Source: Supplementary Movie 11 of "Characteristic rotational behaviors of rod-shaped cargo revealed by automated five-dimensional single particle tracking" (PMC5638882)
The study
The authors follow the position (x, y, z) and two orientation angles of single gold nanorods on and in live A549 human lung cancer cells. The rods are coated with transferrin so that cells take them up. They use differential interference contrast (DIC) microscopy with a wedge prism at the back focal plane of the objective (parallax-DIC).

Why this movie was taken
It is one of several additional examples of a nanorod in a vesicle inside a cell. There is no fluorescent marker. The prism forms two half-plane images of the same sample, in the upper and lower halves of the sensor, so one rod gives a pair of spots; the distance between them reports its height. A rod looks bright, dark or half-and-half depending on its orientation. An automatic feedback moves the objective to keep the target in focus, so the focal plane in the cell can change. Most such recordings used 33 ms exposures; the frame interval and scale of this file are not stated. No label marks the target in the first and last frames.

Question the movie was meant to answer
How do the position and orientation of a nanorod-containing vesicle change over time inside a living cell?

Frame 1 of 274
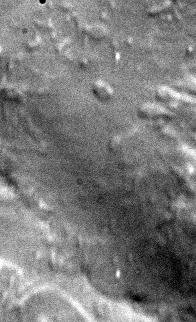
A live A549 lung cancer cell is handling transferrin-coated gold nanorods, and the movie is about to follow one that the study places inside a vesicle. Transferrin normally binds its receptor at the plasma membrane, is gathered into clathrin-coated pits and enters early endosomes. From there, kinesin and dynein carry vesicles along microtubules, while the crowded cytoplasm, actin and tethers to other organelles hold them back. The rod acts as both position marker and compass: if it is fixed to the vesicle membrane, its turning reports vesicle rotation, but if it is loose in the lumen it could tumble on its own.

The likeliest rod is the compact, bright body that appears once in each half-image, at matching lateral positions, as expected for one particle seen through the two halves of the prism. Both its images are bright, so the rod now holds one orientation strongly enough to see. The vesicle membrane itself is not resolved. Around it, the cytoplasm contains a rounded organelle, perhaps a larger vesicle or lipid droplet, and elongated bodies that are probably mitochondria, all given relief by refractive-index gradients. One frame cannot tell whether the vesicle is being transported, tethered or jiggling in place.

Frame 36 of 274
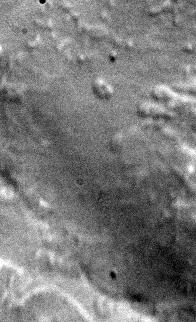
The vesicle's nanorod is turning again and again while the vesicle itself hardly travels, so its rotation is much freer than its translation. The rod's two images go from both bright, through unequal bright, dark and half-and-half patterns, to both dark now. The mismatch between them suggests that the rod also tilts out of the focal plane, as each half of the prism views it from a different side. These reversals also strengthen its identification as the target.

The rod stays within a small region until late in the interval, then both images shift sideways together by about one spot width. The rounded organelle nearby holds its place, so this is not cell or stage drift. The spacing between the two images barely changes, so the rod's height relative to focus is nearly constant.

Loose confinement by cytoskeleton or a flexible tether could allow such turning, but so could a rod tumbling inside the lumen. The late step may be a brief motor pull or a thermal hop; one displacement cannot tell.

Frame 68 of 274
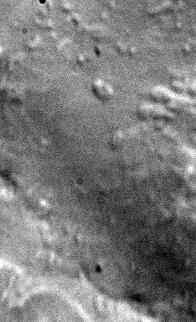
The vesicle makes a short directed-looking excursion and then slows without quite stopping. Both nanorod images move together by about two spot widths between frames 36 and 47, then creep about one spot width further in a similar direction by frame 68. The rounded organelle keeps its place while the rod passes it, so the cargo moves through the cytoplasm rather than with it. A short motor run along a microtubule is a reasonable guess, but without a length scale or a longer path, a cytoplasmic push or a thermal hop remains possible.

Rotation becomes clearly restrained before the movement ends. The rod flickers and weakens up to about frame 43, then from frame 44 to 68 stays dark in both images apart from brief half-and-half tilts near frames 50 and 63, with frame-to-frame contrast changes less than half those before. It thus holds one orientation while still creeping. Motors or tethers gripping the vesicle could limit its turning, though wobble faster than an exposure may be missed. The near-constant image spacing shows that the rod stays close to focus; the feedback could conceal a real height change.

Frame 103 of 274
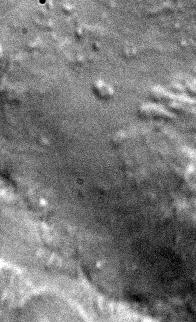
The vesicle edges a little further along its outward path and then parks, while its nanorod starts turning again, so the orientational restraint seen in the last interval was temporary. Both images flip from dark to bright by frame 74, weaken around 76 to 78 and are bright again by 82. Both are strongly dark at 86, and again at 90, bright near 98, and end mismatched, weakly dark above and bright below.

Comparing dark lobes with dark lobes, both images advance by about two-thirds of a spot width by frame 86, so lobe swapping does not explain the shift; after that they hold their place. The vesicle may have left its motors or be held by a flexible tether that limits travel but allows turning; a rod loosening inside the lumen would look the same.

After frame 95 the upper image is often weak while the lower stays bright. Defocus should weaken both, so the rod more likely tilts toward the optical axis or wobbles within an exposure. The rounded organelle stays put while nearby small granules shift, so the cytoplasm remains active around this stalled cargo.

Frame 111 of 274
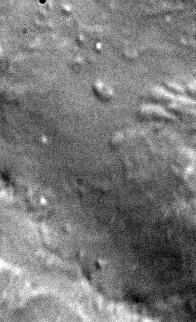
The parked vesicle's nanorod now turns in steps, holding one orientation between two reorientations. From the dark-above, bright-below mismatch, both images become strongly dark by frame 104 and stay so through 107. The upper image then weakens, turns half-and-half at 110 and is bright at 111, while the lower fades to a weak dark-and-bright pair. The mismatch has thus reversed, so the rod probably now tilts out of plane in a different direction.

The dwell weakens the loose-rod explanation: a small rod free in watery lumen should tumble far faster than an exposure and blur its contrast. In other cells, transferrin-coated rods sat tightly at the endosomal membrane, while some non-specifically internalised particles spun rapidly inside (PMC11304332). Attachment to the membrane is therefore more likely here, with the vesicle swivelling between positions allowed by flexible tethers or cytoskeletal contacts, though a rod sticking intermittently inside would look similar.

Contrast returned within a frame while neighbouring organelles kept their sharpness, so the upper image's earlier weakness was probably orientation rather than defocus. At frames 110 and 111 the upper image shifts by up to about half a spot width and the lower one less. This could be a small slip of the vesicle or an effect of the rod's tilt on its lobes; no transport run has resumed.

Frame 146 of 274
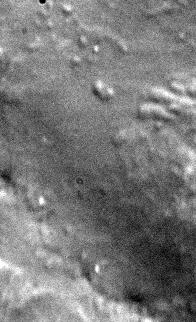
The vesicle remains confined, but its nanorod is reorienting often again. From the bright-above mismatch, both images become partly bright at frame 117, dark at 123 and bright at 129. They split once more into weak bright above and dark below at 134, then strong bright above and weak below at 140, before both end bright. The recurring mismatches suggest continued tilting out of plane. Turning among recurring contrast states, without a steady progression, fits a membrane-bound rod swivelling on a flexible hold, though a rod sticking intermittently inside the lumen remains possible.

After frame 129, both images shift together by less than about a spot width and remain displaced. Comparing bright lobes with bright lobes makes lobe swapping an unlikely cause, but this could be slack in a tether, a cytoplasmic nudge or a weak motor pull; it is no sustained run.

Beside it, a blurred body gives way to a curved thread, perhaps a mitochondrion or membrane tubule changing shape. Neighbouring organelles also sharpen, so refocusing may contribute.

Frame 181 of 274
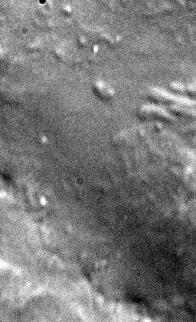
The nanorod's vesicle stays held in place and alternates between quiet spells and fast swivelling, while a neighbouring organelle travels. After a half-and-half upper and faint lower image at frame 152, both images are mostly bright from 156 to 166, with only a brief upper fading near 159. The rod then turns rapidly, going dark at 167, bright above at 168, dark at 169 and bright by 171. It is weak at 175 and now bright above with its lower partner almost lost. A lasting orientation broken by quick reversals fits a flexible hold that sometimes grips the vesicle.

Beside it, a small elongated organelle moves steadily away by about three rod-spot widths, slowing after frame 169. A motor-driven run is plausible, and suggests that local crowding alone does not immobilise the rod's vesicle; its own tether or lack of engaged motors may.

Early in the interval both rod images slip back together by less than half a spot width, partly undoing their recent displacement, as expected from slack in a tether. Their spacing changes too little to show a height change. The curved thread's free end swings and then shows a bead beside it; bending or another vesicle arriving could explain this, so fission is not established.

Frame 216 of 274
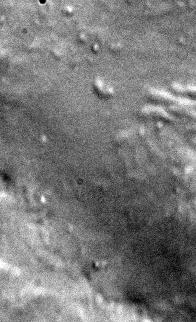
The vesicle is still held in place while its nanorod turns fast, so nothing here suggests that motor transport has resumed. Each image reverses between bright and dark about 15 times in the interval. Both are bright at frame 187, half-and-half to dark from 190 to 192, strongly dark at 194 and 196 with the upper one bright in between, mostly bright above from 199 to 204, dark around 206 to 208 and bright at 209. Both end half-and-half. The two images mostly change together, so much of the turning is probably in plane, while mismatches at 195 and 210 to 213 suggest passing tilts.

Both rod images wander sideways by less than about a spot width without net progress, as expected for thermal jiggling on a flexible tether or in a small cytoskeletal pocket; opposing motors are another possibility, since in other cells paused vesicles jiggle while their motors stay engaged (PMC12937800). Their spacing gives no sign of a lasting height change.

Nearby, the curved thread fades, leaving a blurred bead by frame 216. Since neighbouring organelles stay sharp, it probably moved out of focus or changed shape. The supposedly rounded organelle now looks two-lobed, its cleft clearer after frame 204; it may be bending or turning, or be two touching bodies, so division is not established.

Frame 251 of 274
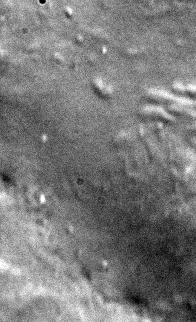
The nanorod's vesicle is creeping again, and it goes back toward where it started, so its hold is not a fixed anchor. From about frame 225 both rod images retreat together, in fits and starts, by nearly two spot widths along the line of the outward run, while the two-lobed organelle and likely mitochondria stay in place. Comparing bright lobes gives this same net shift, so lobe swapping alone cannot explain it. A recoiling tether, an opposing motor team or a local cytoplasmic push could drive it. In reconstituted vesicles, opposing kinesin and dynein alone can produce such pauses and reversals (PMC10662051). A faint neighbouring body shifts the same way, which fits a shared push or track, although its changing shape makes its displacement uncertain.

The rod keeps turning as it moves, so the vesicle is not travelling in a rigidly held orientation. At frame 228 it is strongly bright above and weak below; both images are bright from 236 to 239, half-and-half or dark from 240 to 250 and bright again at 251. The lower image crosses a pale body on the way, so its bright part cannot be read cleanly as tilt. The image spacing narrows slightly during the creep, possibly from a small height change, but lobe shape and that pale body could contribute.

The two-lobed organelle's cleft varies without the lobes separating, so there is still no evidence of division.

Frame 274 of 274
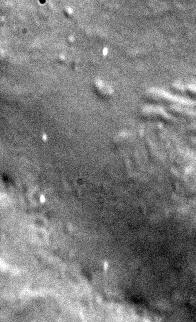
The backward creep ends by about frame 258, and the nanorod's vesicle is confined again but still swivelling, so drawing back did not free it for transport. Both rod images then jiggle by less than a spot width, and their spacing fluctuates without a clear sign of lasting height change. Both are dark from frame 252 to 256; the upper is then weak beside a bright lower at 259 and 266, with a dark, bright-edged upper at 263. Both are bright from 268 to 270, turn dark and half-and-half at 271 and again at 273, and end bright. The mismatches around 258 to 266 suggest out-of-plane tilt. The rod holds one orientation for about five frames and later reverses within single frames, so its freedom to turn varies even while parked.

A small granule nearby moves away by nearly two spot widths, fastest before frame 259, perhaps carried by a motor, while the two-lobed organelle stays put, undivided.

Overall, the vesicle makes one outward advance and a partial return between holds, and its rod turns for most of the movie, with a few quiet spells. A flexible tether with occasional motor pulling fits best, though neither is visible and some rod movement inside the lumen remains possible.

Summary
An A549 cell normally takes up transferrin through clathrin-coated pits into endosomes, which motors move along microtubules while tethers and crowding hold them back. The likely target rod, inside a vesicle by the study's account, reports where its vesicle goes and how it turns. Until about frame 30 it stays in a small region while reorienting. It then moves nearly five spot widths, mostly by frame 47 and with a slow tail to about frame 86. From then to about frame 224 it is held in place within about a spot width, yet keeps switching between bright, dark, half-and-half and mismatched image pairs. From about frame 225 to 258 it creeps back by nearly two spot widths along the outward line. It is then confined to the end. Occasional pulling by motors on a flexibly held vesicle is a reasonable guess. The interval is not stated; at 33 ms per frame, the movie would last about 9 s.

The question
The movie answers this partly. Position changes intermittently: an outward move (frames 31–86, slowing after 47), a long hold (86–224), a partial return (225–258) and a final hold. Orientation changes through most of the movie, often reversing within one or two frames, whereas a steadily bright spot elsewhere in the field changes little from frame to frame, so focus or lamp flicker is not the cause. The clearest quiet spell is frames 44–69, when both images stay dark almost throughout; shorter ones are 104–107 and 156–166. Mismatched images at 103, 111, 181 and around 258–266 suggest out-of-plane tilt, while at 182–216 the two images mostly change together, suggesting more in-plane turning. The image spacing widens slightly by about frame 100 and is narrower at the end. In the study's calibration movie the spacing grows as a rod rises above focus; scaled roughly by spot size, the later narrowing would be about half a micrometre downward relative to focus, but lobe shape, a pale body overlapping the lower image and the focus feedback confuse this. Angles, speeds and true depth cannot be read without calibration of this file. The membrane is unresolved, so rod and vesicle rotation cannot be separated.

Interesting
The vesicle partly retraces its path (compare frames 47, 86, 216 and 251): on the way back it passes close to where it was near frame 47. Kinesin and dynein may alternate on one microtubule, as they can on reconstituted vesicles without other regulators (PMC10662051), or a stretched tether may recoil. The reversal is clear; its cause is uncertain. Labelling microtubules and acutely inhibiting dynein or depolymerising microtubules would help separate these.

Turning is restrained in the slow tail of the outward move (frames 44–69), then frees up as the vesicle parks. Motor or tether engagement may limit rotation. The restraint is measured but its link to motors is a guess, because the return creep shows turning during movement, and transferrin rods in other cells rotate during both runs and pauses (PMC11304332). Correlating calibrated angles with speed over many vesicles, with labelled motors and a membrane marker, would test it.

A neighbouring elongated organelle travels about three spot widths at frames 146–181 while the rod's vesicle is held. Local restraint may therefore be specific to the cargo, such as a tether to another organelle. Elsewhere, paused vesicles jiggle with motors still engaged against such resistance (PMC12937800). The contrast is clear, but the explanation is a guess. Labelling endosomes, ER and actin, then disrupting contacts or actin, would show what releases the vesicle.

